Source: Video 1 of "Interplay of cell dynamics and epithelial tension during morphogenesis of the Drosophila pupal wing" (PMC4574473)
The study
The authors film the wing epithelium of living Drosophila pupae, track its cells, and use laser cuts, a mutant and a mechanical model to study how cell behaviour and tissue stress relate to wing shape.

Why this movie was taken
To test whether extracellular matrix physically links the wing epithelium to the overlying pupal cuticle near the wing margin. A UV laser is aimed at the space between the tissue and the cuticle, not at the cells. Cells express E-Cadherin:GFP (greyscale), which marks cell outlines at the apical junctions. Green lines show the site of each cut just before it is made. The caption says "ablations", and the first and last frames show different fields, so the file probably joins several clips; this is an inference. The wings are probably wild type, about 22-24 h after puparium formation as in the matching figure, but the caption does not give genotype, age, frame interval or scale.

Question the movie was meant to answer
Does anything change in the wing epithelium or its margin after the space next to it is cut, and if so, where and how fast?

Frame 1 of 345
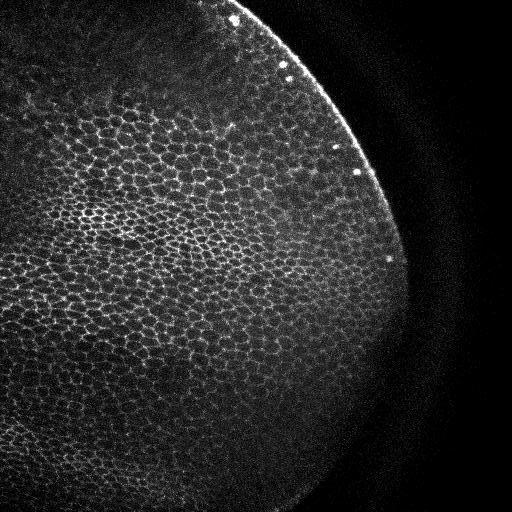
The distal pupal wing blade is intact and uncut, a continuous epithelium whose cells are held together by E-Cadherin at their apical junctions. E-Cadherin:GFP outlines a closed mesh of polygonal cells with no tears, and the wing ends in a smooth, convex margin. Bands of smaller, tightly packed cells run toward the margin between regions of larger cells; these are probably prospective veins and interveins. Where outlines fade, the domed tissue has probably left the focal plane, so the fading does not indicate lost junctions.

From other work, the hinge contracts during these stages and pulls on the blade. Because the margin resists, tension builds along the proximal-distal axis, and cells elongate, rearrange and divide as the wing lengthens. That resistance is thought to come from apical extracellular matrix, including the giant protein Dumpy, tethering the epithelium to the cuticle. E-Cadherin:GFP cannot show this matrix, so the gap outside the margin looks empty; a very faint arc beyond it may be cuticle.

The cut tests that hidden link. If matrix there bears load, severing it should let the margin recoil inward within moments, moving nearby cells with it. A single frame cannot reveal tension, so this smooth margin is only the baseline.

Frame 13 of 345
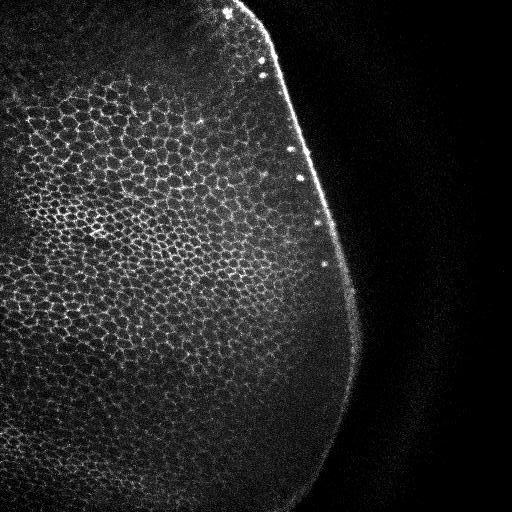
The wing epithelium springs away from the cuticle once the space beside its margin is cut, as expected if hidden matrix there was holding it under tension. The laser line runs along the distal margin, just outside the cells, and is shown on a held image in which the margin is still in place. In the very first image after the cut, the margin has retracted proximally by four to six cell diameters opposite the middle of the line, but only about two near its end. It bends sharply there, where intact attachments probably still hold the neighbouring margin.

The margin remains continuous, so the cells retract as a connected sheet. Blade cells follow by an amount that falls smoothly from about five diameters near the margin to two deep in the blade. The distal tissue therefore shortens along the proximal-distal axis, and its cells lose roughly 40% of their mean elongation along that axis, as expected from elastic release of stretch. Cells nearest the margin have blurred, perhaps because the sheet tilted. Laser-induced contraction is not excluded. The snap fits inside one image interval, but its speed is unknown because that interval is not given.

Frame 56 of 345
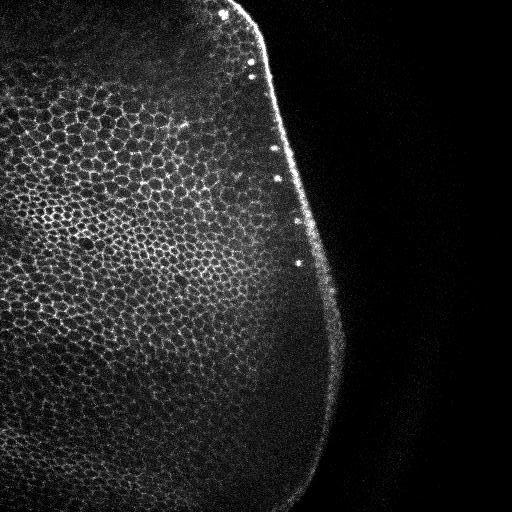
The wing epithelium keeps retracting after the initial snap, but ever more slowly, like a stretched viscoelastic sheet settling toward a new balance of forces. The margin spots beside the cut move roughly one to two more cell diameters proximally. Nearly half of that comes in the first sixth of the interval, and the rest tapers to a creep. Nothing springs back, so no tether has visibly re-formed.

This slowdown fits passive release of stored tension, resisted by friction and cell viscosity. Steady pulling by the hinge alone would not predict it, though hinge contraction may drive the slow tail. Blade cells near the margin follow almost as far as the most displaced spots, and cells deep in the blade by only about 40%, so the distal tissue shortens further while its junctional mesh stays closed. Margin cells near the sharp bend barely move, supporting intact attachments there. The margin broadens into a band beside the cut, probably because the freed edge tilts or shifts in depth.

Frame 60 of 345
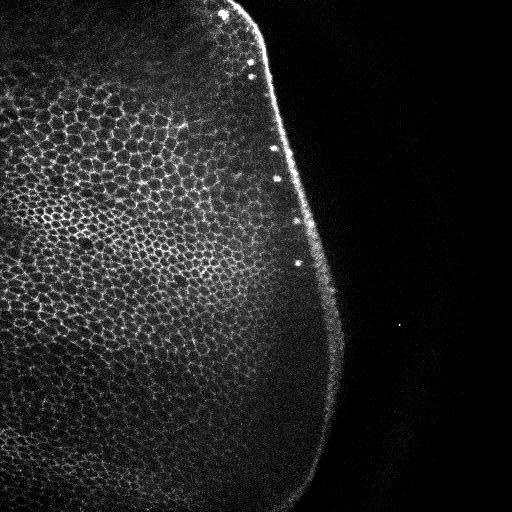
The wing epithelium has almost stopped moving, so the forces on its freed distal edge are now close to balance. Over these few frames the margin and the bright spots beside it hold position to within a small fraction of a cell diameter, no more than the flicker between neighbouring frames. The near-standstill extends the slowing seen earlier and fits a released sheet that has spent most of its stored elastic tension. Any remaining hinge pull is probably balanced by the stretched tissue and the attachments still holding the margin outside the cut, though a slow creep could be hidden in so short an interval.

The margin does not rebound toward the cuticle, so there is still no sign that the tether has re-formed. The blade cells also keep their places and their closed E-Cadherin mesh; small changes in outline sharpness probably reflect slight focus shifts, not junction remodelling.

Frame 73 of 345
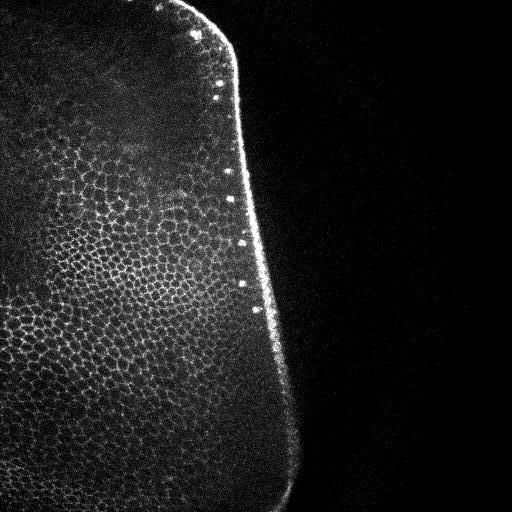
The wing epithelium gives way a second time after a new cut, so some matrix near the distal margin was apparently still bearing load. The line lies about seven cell diameters outside the retracted margin, close to the path of the first cut relative to the tissue, and is shown in a different, dimmer focal plane. The laser probably reached links left at another depth. In the first image after the cut, the margin spots have moved proximally, the most displaced by a little over two cell diameters, while those near the bend barely move. This gradient indicates local release, with the neighbouring margin still held. The whole field shifts just before the cut, which is mostly repositioning, but spots beside the first cut end up about one cell further proximal than that shift explains, perhaps from creep or tilt between images.

The near-standstill at frame 60 therefore meant balance with remaining tethers, not that most stored tension was spent. The margin straightens further and stays continuous, and blade cells follow by up to one cell diameter. E-Cadherin outlines remain closed where in focus; patches fade, probably because the sheet sinks or tilts. Laser-induced contraction is still not excluded.

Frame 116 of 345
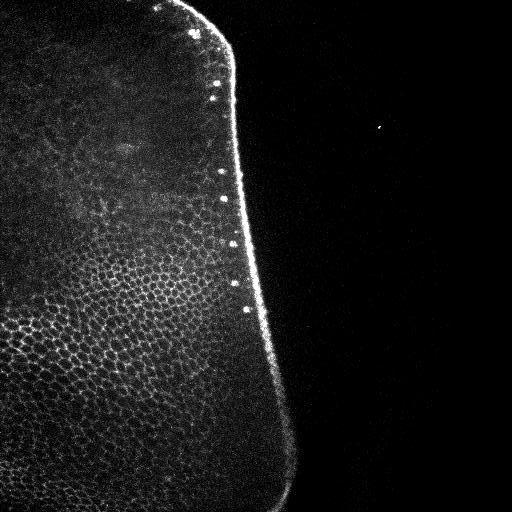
The wing epithelium relaxes again after the second cut, repeating at smaller scale the slowing retraction seen after the first. The most displaced margin spots move proximally by roughly two-thirds of a large-cell diameter. About 40% of that comes in the first sixth of the interval and most by the midpoint, leaving only a slow creep. This again fits a viscoelastic sheet whose stored tension is released against friction and cell viscosity, with continued hinge pull possibly contributing to the tail.

Margin spots approaching the bend move only about a third as far, and the bend itself hardly moves, so neighbouring attachments probably still hold. The margin stays continuous and does not rebound, giving no sign that its tether re-forms.

The outlines of large blade cells fade progressively, probably because the relaxing sheet sinks or tilts out of focus. In-focus E-Cadherin contacts remain closed, so nothing indicates tearing or junction loss.

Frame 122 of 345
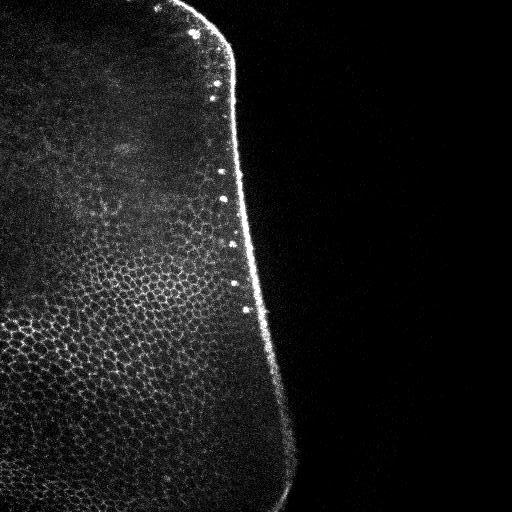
The wing epithelium has come to a second near-standstill, with the forces on its distal edge again close to balance. The margin and the spots beside it hold position to within a small fraction of a cell diameter. Any remaining proximal drift is no larger than frame-to-frame flicker, so the slow creep that ended the last interval has either stopped or become too small to detect in so few frames.

As the second cut showed after the earlier pause, stillness does not mean that the tissue is free of tension. Hinge pull and residual stress are probably balanced by the stretched blade and by surviving attachments, including those holding the margin at the bend. Only another cut could reveal whether uncut matrix still bears load here.

The margin does not rebound, so there is still no sign of re-tethering. Blade cells keep their neighbours and their closed E-Cadherin outlines where in focus; slight changes in sharpness are probably focus and noise, not junction remodelling.

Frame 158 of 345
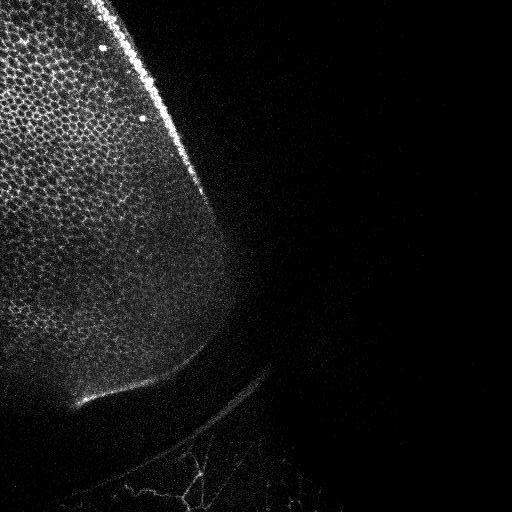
The wing epithelium recoils at a different site, the rounded corner of its margin, so tension-bearing matrix apparently holds this corner outward too. The view has been moved along the same wing: the vein-like band, blade cells and a margin spot beside the released edge can all be matched, so this corner adjoins the stretch already freed.

The laser passes along the same curved line outside the corner three times. After the first pass, cells behind the corner move by at most a third of a cell diameter, and after the second by almost nothing. In the first image after the third, the corner pulls in diagonally by roughly two cell diameters and becomes blunter. Blade cells behind it follow by one to two, spots along the straight margin move only about half a cell, and the far end of the other margin barely shifts. The faint arc and branched structure outside the wing stay put, ruling out a simple field shift.

This gradient fits local release, with neighbouring attachments still holding. The failed passes probably left enough links to carry the load, and they show that aiming the laser at this gap does not by itself make the tissue contract, although the delivered energy is unknown. E-Cadherin outlines stay closed where in focus; the faint corner probably lies at another depth.

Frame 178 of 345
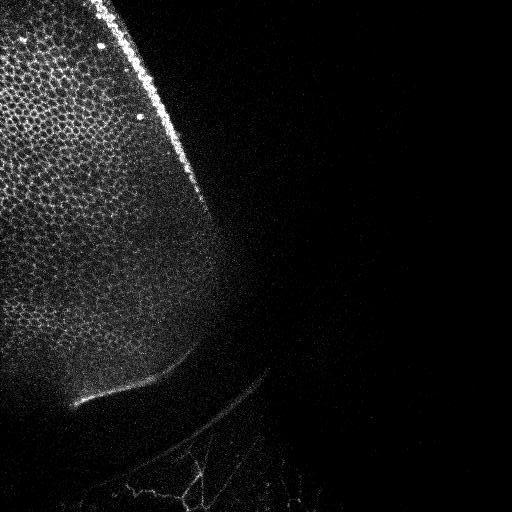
The epithelium at the released corner goes on retracting but is already slowing, so this site relaxes much as the distal margin did after its cuts. The corner-side end of the curved margin draws in by roughly one more cell diameter, less than in the initial snap, and blade cells behind it follow by a similar or smaller amount. Spots beside the straight margin shift only about a third of a cell, roughly three-quarters of it in the first half of the interval, and then creep. The branched structure outside the wing keeps its place, so this is tissue movement.

The curved margin now bends more sharply where the displaced corner meets its less mobile stretch, probably because surviving attachments still hold that stretch. The slowing fits stored tension released against friction and cell viscosity. E-Cadherin outlines stay closed where in focus, so the sheet deforms without visible tearing. The corner does not rebound, giving no sign of re-tethering.

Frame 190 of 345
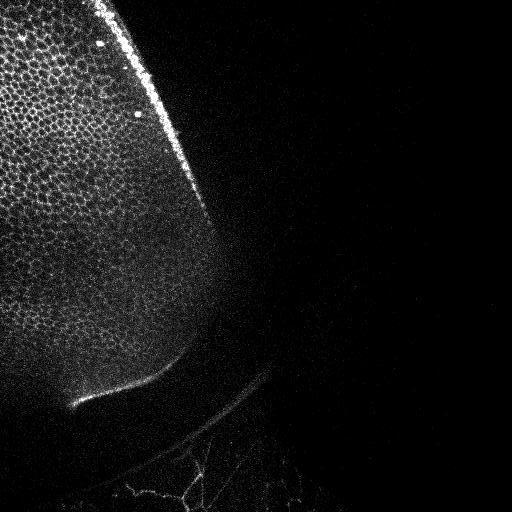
The epithelium at the corner yields a little further after the laser retraces the same line a fourth time, so some load-bearing matrix probably remained there after the first release. The corner is shown in a different focal plane in which the margin runs unbroken around it. This supports the earlier guess that the corner looked faint because it lies at another depth, not because it tore.

In the first image after the cut, the spots beside the straight margin, which had almost stopped moving, shift again by about a third of a cell diameter, with nearby blade cells following by up to half a cell. The corner-side stretch of the curved margin draws in by somewhat less than one cell and turns up more steeply, while its far end and the branched structure outside the wing hold still.

This smaller response fits a stretch whose tension was already largely relieved, or a cut that severed few remaining links. In-focus E-Cadherin outlines stay closed.

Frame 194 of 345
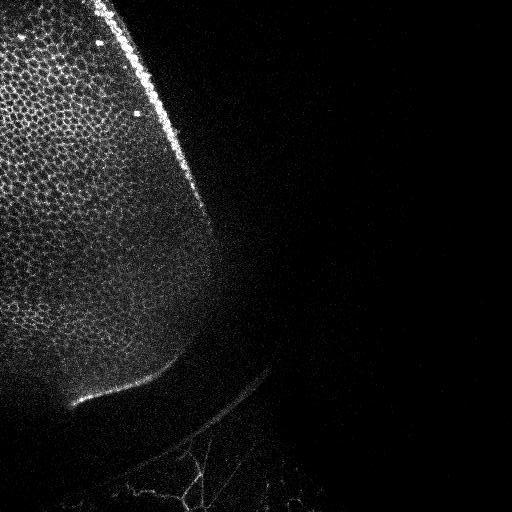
The epithelium at the corner is close to rest again, with at most a slow creep left from the latest cut. The spots beside the straight margin drift inward by only about a tenth of a cell diameter, close to flicker although in the same direction as the earlier retraction. The far end of the curved margin and the branched structure outside the wing hold essentially still.

This supports the earlier view that the cut released little remaining tension: most of the visible response had already occurred by frame 190, and what remains fits the tail of viscoelastic relaxation. The epithelium probably now balances residual stress and any hinge pull against its stretched cells and surviving attachments, though four frames are too few to exclude continued creep.

The corner does not rebound, so re-tethering is still not apparent. In-focus E-Cadherin outlines stay closed; slight changes where the corner is faint probably reflect depth, not junction remodelling.

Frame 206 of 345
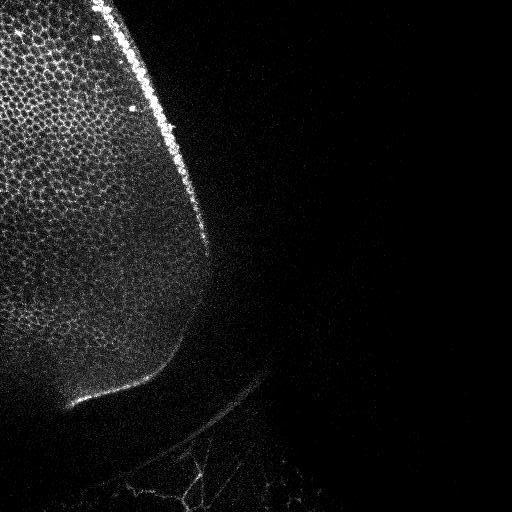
The epithelium at the corner retracts again after another cut, so the earlier pause was again a balance with surviving tethers. The new line repeats the old path well outside the corner but extends about a quarter further toward the distal margin. In the first image after it, the spots beside the straight margin have moved diagonally inward by roughly two-thirds of a cell diameter, about twice their response to the previous cut. The stronger response probably comes from matrix along this newly reached stretch, although links missed earlier at another depth could contribute.

The corner-side stretch of the curved margin draws in by about one cell diameter and turns up more steeply, while its far end shifts much less and the branched structure outside stays put. Blade cells further in move less than the margin spots, as expected if the release spreads inward and weakens.

The margin can now be followed almost continuously around the corner, probably because the freed edge tilted or shifted into focus. In-focus E-Cadherin outlines stay closed.

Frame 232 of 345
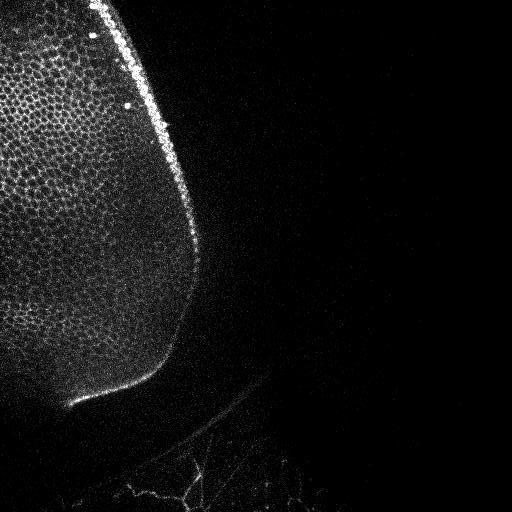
The epithelium at the corner keeps relaxing after the latest cut, with the decelerating retraction seen after earlier releases. The spots beside the straight margin move inward by roughly half a cell diameter: over a third of that comes in the first four frames, more than half by frame 215, and almost none in the last few. This fits stored tension dissipating against friction and cell viscosity, with any hinge pull confined to a weak tail.

The margin at the corner itself moves furthest, by more than one cell diameter, while the far end of the curved margin and the branched structure outside the wing stay put. Release is therefore centred on the corner. The curved margin folds into a tighter bend where it meets its immobile stretch, which is probably still tethered.

More margin cells become traceable toward the corner, probably as the freed edge tilts or shifts into focus. In-focus E-Cadherin outlines stay closed, and nothing rebounds to suggest re-tethering.

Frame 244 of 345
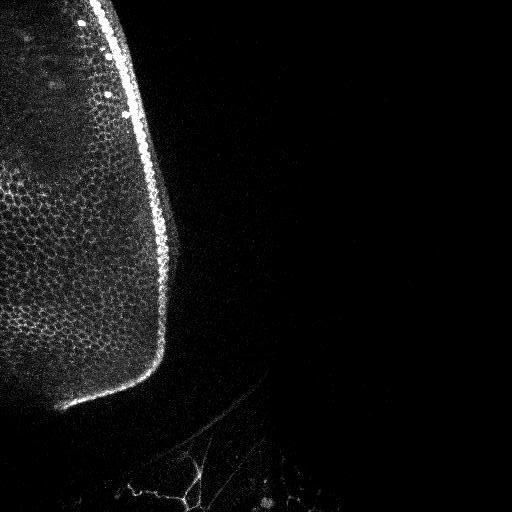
The epithelium near the corner gives way again, and further than after any earlier cut here. The line now lies further along the distal margin, only partly overlapping the earlier cuts, with the margin still bulging toward it. In the first image after it, the upper part of the corner has drawn in by about three to four cell diameters and spots beside the straight margin by about two. Matrix on this fresh stretch was therefore probably carrying much of the load that kept the bulge in place.

The far end of the curved margin moves by only about a quarter of a cell, so the stretch beyond the bend is still held, and the branched structure outside the wing stays put. The margin straightens and the bend tightens between the freed and held parts. Blade cells follow by two cell diameters opposite the cut and by less than one nearer the bend.

The view was refocused just before the cut, which brought cells beside the margin into focus; the further loss of inner outlines afterwards probably means that the released sheet tilts or sinks. In-focus E-Cadherin outlines stay closed, so tethers rather than junctions seem to have failed. Laser-induced contraction is not excluded.

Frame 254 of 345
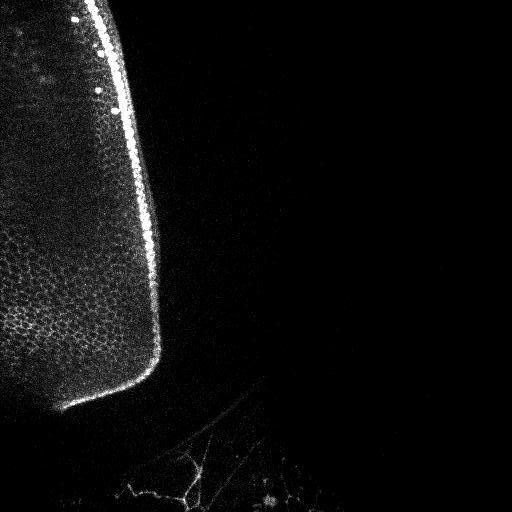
The epithelium at the released corner keeps retracting but is slowing, again like a viscoelastic sheet dissipating stored tension. The mid-stretch of the margin draws in furthest, by roughly one and a half to two cell diameters, and becomes almost straight, while the spots beside it move about one. Nearly half of the spots' movement comes in the first three frames. The rest continues at about half that rate without stopping, so the tissue is not yet balanced, and hinge pull may contribute to this tail.

The margin moves less than half a cell near the tight bend, and beyond it the far end stays still, as it almost did through the cut. Blade cells behind the bend follow by about half a cell. Surviving attachments probably anchor this region.

The patch of missing E-Cadherin outlines widens across the inner blade as the margin retracts, probably because the relaxing sheet sinks or tilts out of focus. The outlines still in focus stay closed, so nothing suggests tearing.

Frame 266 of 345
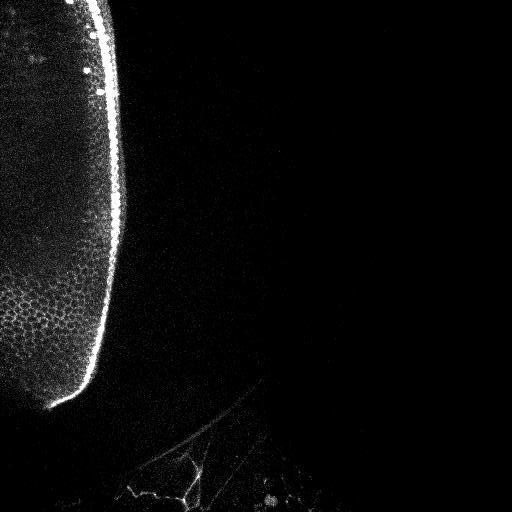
The epithelium gives way at the tight bend itself once the laser cuts around it. This supports the earlier guess that surviving matrix anchored the bend, and shows that the anchor was carrying substantial load. The line curves through the gap outside the bend while the margin there is still sharply angled. In the first image after the cut, the bend has collapsed inward by roughly six to seven cell diameters, the largest displacement so far at this corner. The mid-margin has drawn in by about three to four and the spots beside it by two to two and a half.

The margin's far end moves by about one and a half cells, so a smaller bend now forms nearer to it, probably where remaining tethers take up the load. The branched structure outside the wing stays put. Blade cells behind the bend travel with the margin, by about four to five diameters proximally and obliquely away from the held end. Their mesh shortens by only about 8% along the proximal-distal axis and widens by about 5% across it. Most of the sheet here therefore slides as one piece, and much of the shortening must lie further proximally, out of view. In-focus E-Cadherin outlines stay closed and the margin is continuous. Laser-induced contraction is not excluded.

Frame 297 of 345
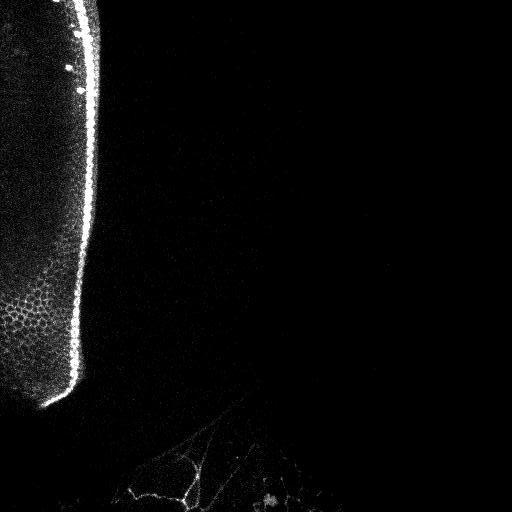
The epithelium goes on retracting after the bend was cut free, but it is settling toward a new balance, like the viscoelastic relaxations after earlier cuts. The mid-margin and the stretch down to the new bend draw in furthest, by roughly three cell diameters, and the spots beside the straight margin by about two. Around a third to nearly half of this comes in the first five frames. By the end, the lower margin has almost stopped and the spots only creep, perhaps under hinge pull.

The far end of the margin moves only about one cell, so the new bend sharpens beside it and the freed margin goes from convex to straight or slightly concave. Surviving tethers probably still hold that end. In-focus blade cells behind the freed stretch move with it, also by about three cell diameters, and keep their spacing from it, so the sheet again slides largely as one piece and the tissue taking up the shortening probably lies further proximally. Their outlines stay closed without obvious compression. The persistent loss of outlines in the inner blade above them is probably a matter of depth. Nothing rebounds to suggest re-tethering.

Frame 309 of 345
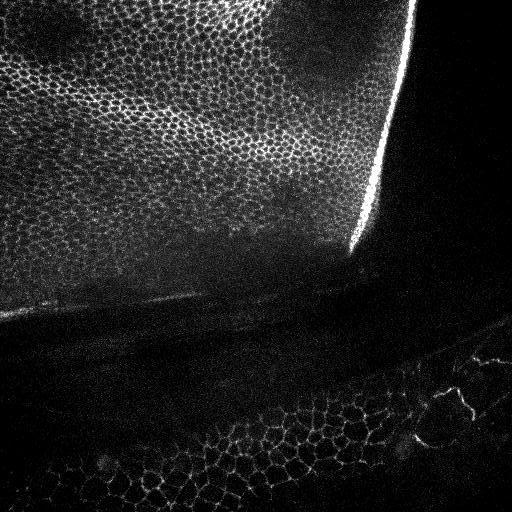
The epithelium at the surviving bend gives way once the laser cuts around it and along the long side of the wing, probably the posterior margin, supporting the earlier guess that tethers held this end. The view has been moved over the same wing: blade cells, the outside branched structure and the bend shift together, placing the bend where it stood before the cut.

In the first image after the cut, the bend has opened, and the margin there lies roughly five to six cell diameters further in. Higher on the distal margin the retraction falls to two or three cells, then about one and a half. Blade cells follow by about one and a half diameters deep inside and up to four near the margin. The cut long side slides proximally by about two and a half cells but moves inward by less than one, so most of the released tension there probably ran along the wing's long axis.

E-Cadherin outlines in the blade and vein-like band stay closed. The margin was already out of focus between corner and long side, so that gap need not be a tear. The larger polygonal cells outside form a separate epithelium that does not move, probably the abdominal epidermis, and the branched structure is probably borders of its larger larval cells. Laser-induced contraction is not excluded.

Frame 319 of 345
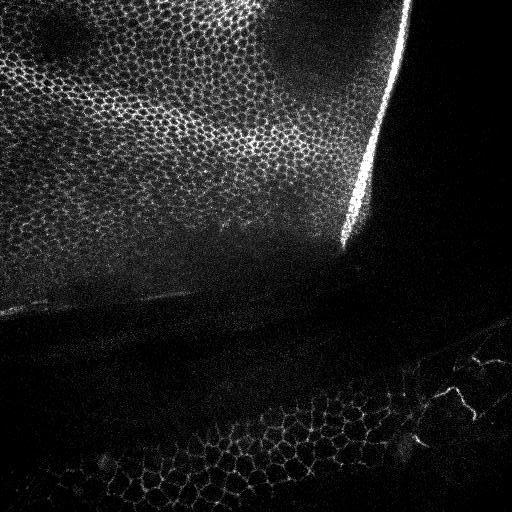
The epithelium keeps drawing back from the end of the margin just cut free, much more slowly than in the five- to seven-cell collapse before, as a viscoelastic sheet would while spending its remaining stored tension. The visible tip of the margin moves by about one cell diameter, proximally and slightly away from the cut long side. About 60% of this comes in the first five frames; the rest is slower but has not stopped, so the forces are not yet balanced and hinge pull may contribute.

The long side slides proximally by most of a cell but hardly moves inward, supporting the earlier view that tension there ran mainly along the wing's long axis. Higher on the distal margin, retraction is about two-thirds of a cell, and nearby blade cells follow, so the region moves together. The outside epithelium stays put.

The freed margin straightens without rebounding. Its lower stretch resolves into small cells, probably because it tilts, and E-Cadherin outlines in focus stay closed.

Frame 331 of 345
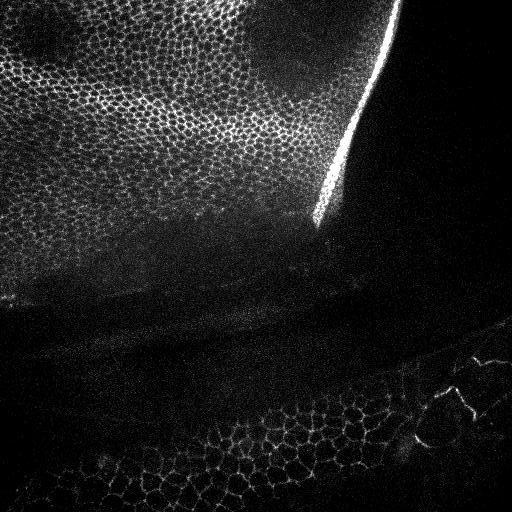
The epithelium at the distal corner and along the adjoining long side pulls back again after the laser retraces the same line, so matrix outside these edges was still bearing load. The line runs beyond the in-focus long side and around the corner. In the different focal plane shown with it, the margin curves around much of the corner, supporting the view that the gap there reflected depth and not a tear.

In the first image after the cut, the visible tip has moved roughly three to four cell diameters proximally and inward. Segments of the long side appear to slide proximally by about four cells but inward by less than half a cell, again suggesting that tension there ran mainly along the wing's long axis. Blade cells well inside the margin follow by about two cells, so this release moves much of the distal sheet together, while the outside epithelium stays put.

E-Cadherin outlines in focus stay closed. Laser-induced contraction is not excluded.

